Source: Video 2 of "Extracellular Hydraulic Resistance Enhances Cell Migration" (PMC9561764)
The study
The authors film cultured mammalian cells, mainly the human breast cancer line MDA-MB-231, on 2D substrates in normal medium (DMEM, about 0.001 Pa.s) or in medium thickened with 1% hydroxypropyl methylcellulose (1% MC, about 1 Pa.s). They test how viscosity affects migration and what actin, ion transport and water flux contribute.

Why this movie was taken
It belongs to the measurements of actin retrograde flow. Live cells, presumably MDA-MB-231, were transiently transfected with F-tractin-EGFP (green), which labels filamentous actin, then given fresh control or viscous medium about 20 h later. Imaging was confocal with a 63× objective, one frame every 3 s; flow was analysed by particle image velocimetry. Two cells are shown side by side. The panels are not labelled; by analogy with the matching figure, left is probably DMEM and right 1% MC, but this is unsure. Printed clock 00:00 to 01:57 (min:s), 40 frames. Scale bar 10 µm.

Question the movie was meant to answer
How does actin move at the cell edge, and does this differ between control and viscous media?

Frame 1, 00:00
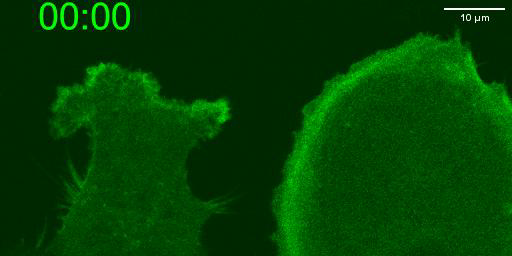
Both cells are probably using actin assembly to support their margins. At a migrating cell's edge, Arp2/3 typically builds a branched network whose growing filament ends face the membrane. Polymerization pushes the membrane outward and the network inward, while myosin II further back helps draw it toward the cell body. Adhesions can couple that retrograde flow to the substrate, so edge advance reflects assembly minus flow. The experiment asks whether a roughly thousandfold more viscous medium changes this balance, through load on the membrane or through altered signalling, adhesion or ion and water transport.

F-tractin shows the cells organizing their filaments differently. The probable control cell concentrates actin in separate, ragged lobes at its front, probably lamellipodia or ruffles, joined by a thinner actin rim. Its concave flanks carry fine spikes, either filopodia or retraction fibres. The probable viscous-medium cell has a broad, convex margin with a nearly continuous actin band several micrometres deep, fringed by short projections. Both interiors are dimmer, although cell thickness and unbound reporter also affect this signal.

One frame cannot reveal flow or whether an edge is advancing, and with one cell per condition, the difference in shape may simply be cell-to-cell variation.

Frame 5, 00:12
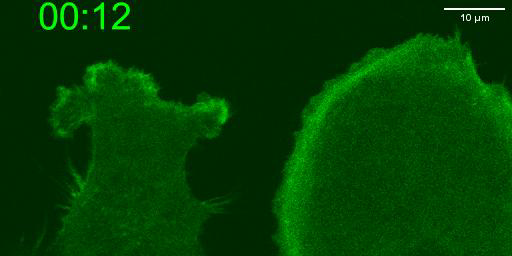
Both cells are remodelling their actin margins locally, with little overall advance in 12 s. In the probable control cell, F-tractin becomes more concentrated along the rims of the front lobes while the actin just behind them dims. Filaments are probably being assembled at the membrane and disassembled or cleared behind it, though ruffles tilting through the confocal plane could look the same. The lobe on the other side of the front pushes out a small, dim bulge, a little under 1 µm within the last few seconds. That is fast for steady lamellipodial growth, so an unfolding ruffle or a small bleb is also plausible.

The probable viscous-medium cell keeps its broad actin band in place. A thin, fainter lip has lain ahead of it along the upper shoulder since 00:00, and its outer edge shifts by no more than about 0.3 µm, so this is an existing protrusion rather than a new one. The flank spikes of the control cell mostly persist. Twelve seconds is too short to follow inward flow reliably in either cell.

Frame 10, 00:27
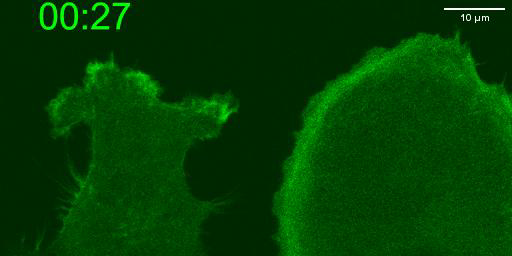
The probable control cell is rapidly reshaping its front, probably through patchy actin assembly plus membrane folding or blebbing. The bulge on its far lobe swells into a rounded pocket about 2 µm high by 00:18-00:21, outlined by faint F-tractin, then broadens and sinks as actin signal fills its base. That order fits a bleb rebuilding its cortex, but a ruffle folding back remains possible. As it flattens, the tip of the same lobe pushes outward by roughly 1.3 µm, mostly in the last 9 s, and breaks into spiky projections. A thin spike, probably a filopodium built from bundled filaments, also grows about 1 µm from the central lobe.

The probable viscous-medium cell keeps its deep actin band stationary and its lip largely in place. Nearer the apex, a shallow scallop flattens by about 0.3 µm, so this margin is slowly giving up a little ground rather than protruding. A nearly still edge could hide assembly balanced by retrograde flow, which I cannot resolve here by eye.

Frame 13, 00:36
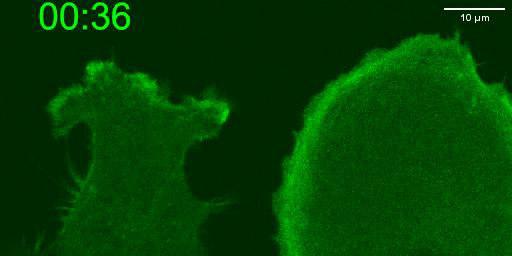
The probable control cell quickly reverses its latest protrusion. The dense, spiky lobe tip pulls back by about 1 µm. Most of its F-tractin-rich projections are gone by 00:30, faint remnants fade after that, and by 00:36 the tip is a smooth, blunt rim with dense F-tractin. Inward flow or contraction has probably outpaced assembly there, compacting the filaments. The spikes could also have folded up out of the confocal plane. The earlier push was therefore a brief fluctuation rather than the start of sustained advance. A faint, diffuse flap remains above this lobe, and a small dim bulge appears on the adjoining side of the central lobe, more consistent with ruffling than steady lamellipodial extension.

The probable viscous-medium cell holds its scalloped outline, outer lip and small projections almost unchanged. Its margin is clearly steadier over these 9 s, but that says nothing about flow speed, since actin may still be turning over within the stable band.

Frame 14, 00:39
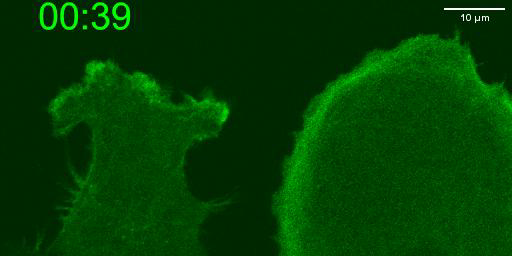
The probable control cell now shows retrograde flow in part of its front. Followed since 00:00, F-tractin features behind the rim of the central lobe drift inward at roughly 1.7 µm/min, and those behind its shoulder at about 1 µm/min, while the rim itself stays close to its place. Filaments are therefore probably being added at the membrane about as fast as the network slides back, although ruffles sweeping rearward over the upper surface could look similar.

In these 3 s the outline changes little. The lobe tip that had retracted stays blunt and rich in F-tractin, so its withdrawal has nearly stopped. The diffuse flap above this lobe now looks more like a thin, uneven actin rim, and the thin spike that had stood on the central lobe disappears, probably by filopodial retraction. The flank spikes persist as a group.

The probable viscous-medium cell keeps its deep actin band, outer lip and small projections in place. Band and interior dim together, which points to an imaging fluctuation rather than filament loss, and no inward movement can be made out in it.

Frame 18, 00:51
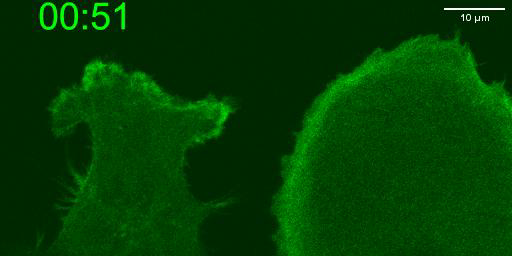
The probable control cell starts a new, weak protrusion from the lobe that had stalled. From about 00:45, a faint, ragged fringe extends roughly 1 µm beyond its tip, while the dense F-tractin rim stays near its earlier position. This probably reflects fresh, sparse actin assembly ahead of compacted older network, although a ruffle tilting into the confocal plane could look similar. F-tractin also strengthens along the lobe's underside, so actin now outlines a dimmer interior.

On the lobe's upper side, a thin spike or fold sharpens by 00:42, shortens by 00:48 and is gone by 00:51, leaving a smoother, continuous rim. It was probably a short-lived ruffle edge or filopodium that was reabsorbed. The central lobe's actin also becomes more rim-like, with dimmer patches behind.

The probable viscous-medium cell draws in its lip along the upper shoulder by a further 0.2-0.4 µm, while the deep band stays put. The lip therefore narrows toward the band, probably because its sparse network is flowing back or disassembling slightly faster than it grows. Lower on the same flank, a scallop pushes out by a similar amount, so the two cancel in the overall outline. Flow within the band remains unresolved.

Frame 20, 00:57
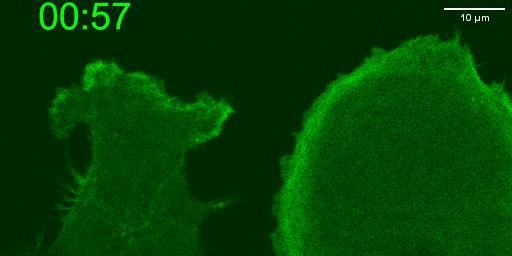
The probable control cell consolidates the weak protrusion it began at 00:45. Dense F-tractin now reaches the lobe's outer corner, about 0.3 µm beyond its position at 00:51 and within the zone where only a sparse fringe lay, drawing the corner into a point. Continued assembly has probably thickened that fringe into a denser network, so the protrusion has lasted longer than the spiky one that collapsed by 00:36. A ruffle settling into the confocal plane could look similar. The opposite lobe's rim also becomes better defined, while the flank spikes persist.

The probable viscous-medium cell keeps its short projections, but its lip along the upper shoulder is now narrow, with the edge lying close against the deep band. That fits continued slow withdrawal of the lip rather than protrusion. The band appears brighter and crisper at 00:57, but the cell interior brightens with it, suggesting an imaging change rather than contraction. Flow within this band remains unresolved.

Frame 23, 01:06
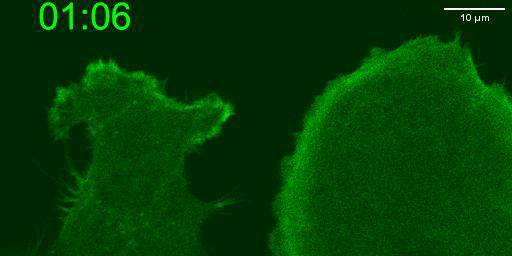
The probable control cell shifts actin within its central lobe toward the leading rim without advancing that rim much. At 00:57, F-tractin marked both the side and top of the lobe. By 01:03 the side had dimmed and the signal had gathered in a ragged band along the top, with two short spikes by 01:06. Assembly is probably becoming focused at the tip while older network behind it disassembles or is carried inward, though a ruffle tilting through the confocal plane could look similar. A dim sheet also fills slightly into the notch beside this lobe, and a small spike persists on the adjoining shoulder from 01:00. The neighbouring lobe keeps its pointed corner, so that protrusion has now held for about 9 s, possibly stabilised by adhesion. The opposite lobe begins to enlarge, by about 2 µm², as its rim breaks into separate dense clumps.

The probable viscous-medium cell keeps its short projections, and its shoulder edge still lies slightly inside its starting position. Low on the flank, a separate scallop bulges outward. The band looks softer again, which supports reading the earlier crispness as an imaging effect. Flow within it remains unresolved.

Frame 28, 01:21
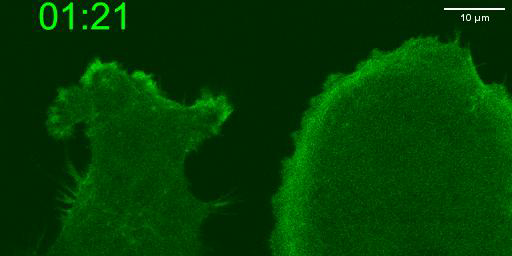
The probable control cell moves actin assembly around the rim of its pointed lobe. A faint flap on the lobe's upper side rises about 1 µm by 01:12 and briefly contains fine spikes. It then narrows by 01:18 as F-tractin fills its base, while the continuous rim along the underside fades into patches. New branched network is probably forming on the upper side while older filaments are lost below. A bleb regaining cortex or a ruffle folding through the confocal plane could give the same sequence. The pointed corner hardly moves, so it has now held for about 24 s, consistent with adhesion but not proof of it. On the shoulder beside the central lobe, F-tractin condenses into a compact cap by 01:18. Since 00:39, actin features have kept drifting inward at roughly 2 µm/min behind the central rim and 1.6 µm/min behind the shoulder, so assembly there is still feeding a flowing network. The opposite lobe keeps enlarging, gaining about 3 µm².

The probable viscous-medium cell turns from slow withdrawal to protrusion: from about 01:12 a shallow scallop bulges from its upper shoulder by about 0.5-0.7 µm and persists. The deep band stays in place, and no inward flow can be made out in it.

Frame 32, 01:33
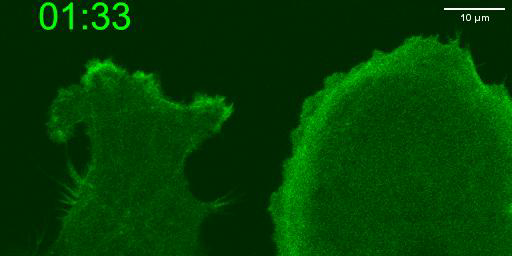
The probable viscous-medium cell is now slowly extending its outer lip. Along the upper shoulder, the scallop that appeared around 01:12 rounds out and then stops gaining, while the one beside it, farther from the apex, broadens steadily from 01:24 and advances roughly 0.7 µm by 01:33. Small points on the margin merge into these smoother lobes. The deep F-tractin band stays roughly in place, leaving a dimmer strip between band and lip. Sparse new network is probably assembling at the membrane faster than it flows back, though pressure-driven bulging or a lip settling into the confocal plane could look similar. The lip thus regains and passes the ground it had lost earlier, while flow inside the band stays unresolved.

The probable control cell keeps redistributing actin without net advance over these 12 s. The flap on its pointed lobe becomes spiky, then thickens into a dense upper rim by 01:33, while the corner stays put. The compact shoulder cap loosens, so it was transient. The opposite lobe holds the area it has gained. Its F-tractin fades along the upper rim and gathers at the lower end, giving a hooked appearance, probably because assembly has shifted there rather than because the lobe retracts.

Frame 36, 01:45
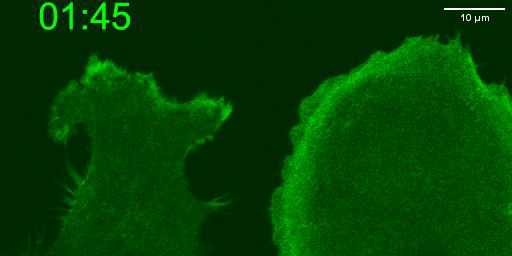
The probable viscous-medium cell moves its protrusion along the shoulder while still extending. The broad second scallop and the margin on either side of it gain about another 0.2-0.3 µm, whereas the scallop nearest the apex, the first to bulge, sinks back by about 0.4 µm. Lower on the same flank a pointed projection gives way to a smooth, wider lobe. The dense F-tractin band behind stays put, so sparse network at the membrane is probably still outpacing its own inward flow where the lip advances. Pressure-driven bulging could look similar, but persistence over more than 20 s makes a brief fluctuation less likely.

The probable control cell continues patchy remodelling without net advance. F-tractin condenses into a compact wedge at its pinned corner by 01:39 and stays there, consistent with filament bundling or compaction at an adhesion. Beside it, a faint flap rises by 01:39 and largely subsides by 01:45, while small actin-rich bumps form along the lobe's underside, where the rim had faded earlier. The central lobe raises a small peak, about 0.7 µm high. The opposite hook holds its shape, so it is not clearly retracting. Flow inside the viscous-medium cell's band remains unresolved.

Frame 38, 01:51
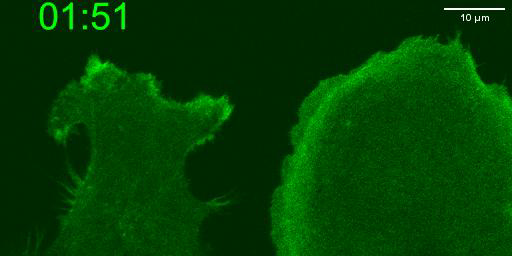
The probable viscous-medium cell now spreads its outer lip mainly sideways along the margin. The edge of the large shoulder scallop extends toward the cell's apex, gaining about 0.3 µm there, and the outline between the scallops becomes smoother. The outermost points of the lower scallops hardly move, so outward extension has slowed or paused over these 6 s. Assembly is probably filling the gaps between protrusions into a more continuous lip, though membrane tension smoothing the outline could contribute. The dense F-tractin band stays in place behind the dimmer lip.

The probable control cell spreads the compact actin wedge at its pinned corner into a longer band along a blunter outer edge. A thin oblique spike or fold appears on that lobe's upper side at 01:48 and shrinks to a nub by 01:51. The wedge was therefore short-lived, which weakens my suggestion of bundling at an adhesion. The central peak and underside bumps persist. Flow within the viscous-medium cell's band is still unresolved.

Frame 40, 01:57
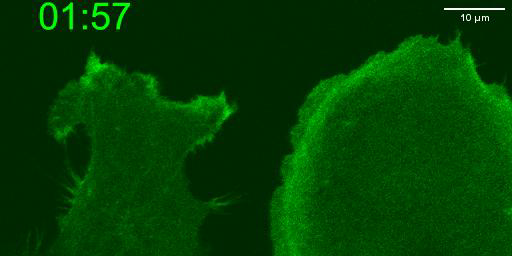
The probable control cell ends the movie by drawing its front into points rather than advancing as a sheet. The F-tractin-rich peak on the central lobe tapers and lengthens by about 0.6 µm, mostly by 01:54. On the neighbouring lobe, the nub left at 01:51 regrows into a short spike while the outer corner extends by about 0.5 µm, leaving a two-pronged edge. Filaments are probably converging into bundles as they elongate at these tips, although upright ruffle folds could look similar. The corner is therefore held only loosely, consistent with changing adhesion or assembly. Flank spikes persist as a group.

The probable viscous-medium cell holds its scalloped lip and deep actin band nearly in place, so its earlier slow extension has largely paused.

Over two minutes, both cells gain a little area. The control margin does so through quick, local fluctuations, the viscous-medium margin by first drawing in and then extending. Actin features behind the control cell's central rim flow inward at about 2 µm/min through the movie, so assembly there mostly feeds flow rather than advance. The viscous-medium cell's band shows no clear inward movement, but its smooth texture could hide it.

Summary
Migrating cells extend when actin assembly at the membrane outpaces retrograde flow, which polymerization and myosin typically drive and adhesions can resist. F-tractin shows two versions of this margin. The probable control cell concentrates actin in separate front lobes that fluctuate. A bleb- or ruffle-like pocket swells and sinks (00:12-00:27), and a spiky tip extends, then retracts by 00:36. A sparse fringe becomes a pointed corner (00:45-00:57), flaps rise and subside after 01:06, and the opposite lobe shrinks until about 00:42, then enlarges until about 01:24. Behind the central rim, actin features drift steadily inward. By 01:57 the front is drawn into points, and its area has grown by about 14 µm², roughly 4%.

The probable viscous-medium cell keeps a broad margin with a deep actin band. Along the shoulder its lip first draws in by about 0.3-0.5 µm (to about 01:03). From 01:12 scallops bulge there and advance by roughly 1-1.4 µm from this low point, while the margin nearer the apex retreats by about 0.5 µm from its starting position. Net visible area grows by about 11 µm², and the lip largely pauses by 01:57. The band stays in place within about 0.3-0.4 µm along the shoulder.

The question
The movie answers this partly. In the probable control cell, F-tractin features move inward at about 2 µm/min behind the central lobe's rim and 1.3 µm/min behind its shoulder, throughout the movie. The rim advances much less, so most assembly there probably feeds retrograde flow; ruffles sweeping rearward could contribute. The other two lobes show no consistent direction. These speeds lie within those reported for lamellipodia in other cells (0.5-7 µm/min) and overlap those for lamella (0.05-2.5 µm/min) [PMC2535565].

In the probable viscous-medium cell, features in the band move inward at no more than about 0.2 µm/min. This is not good evidence of slow flow, because the band is smooth and a faint moving texture could be missed. Edge behaviour differs more clearly: quick local protrusions and retractions against slower, wider shifts. Both cells gain similar area, so this pair does not show that either advances better. A review of another study reports that viscous medium suppresses ruffling and promotes adhesion and spreading in cells including MDA-MB-231 [PMC11507850], which fits the calmer margin. With one cell per unlabelled panel, I cannot attribute the difference to viscosity.

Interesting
1. The probable viscous-medium cell separates a dim outer lip from a dense inner band. The lip moves in and out by about a micrometre while the band barely shifts (00:36-01:03 and 01:12-01:57). These may be distinct actin networks, or reflect thickness. The lip is not a typical lamellipodium, which in other cells is actin-rich [PMC2535565]. The arrangement is clear; its identity is uncertain. Arp2/3 and myosin II imaging, a membrane or volume marker and speckle microscopy could distinguish them.

2. That cell shifts protrusion along its margin: the shoulder advances from 01:12 while the edge toward the apex withdraws. Local Rac activity, adhesion or pressure could bias protrusion. I am moderately confident of the redistribution, but not its cause. A Rac biosensor, paxillin imaging and Arp2/3 inhibition would help; extension that survives inhibition would favour pressure.

3. The probable control cell retains a comb of flank spikes throughout while its front lobes remodel within seconds. Individual spikes thicken, shorten and shift over tens of seconds, so they are slow rather than static. They may be adhesion-anchored retraction fibres rather than dynamic filopodia, but I am only moderately confident of this. Longer imaging with adhesion and filopodial-tip markers (such as myosin X), plus photobleaching of their actin, would test it.

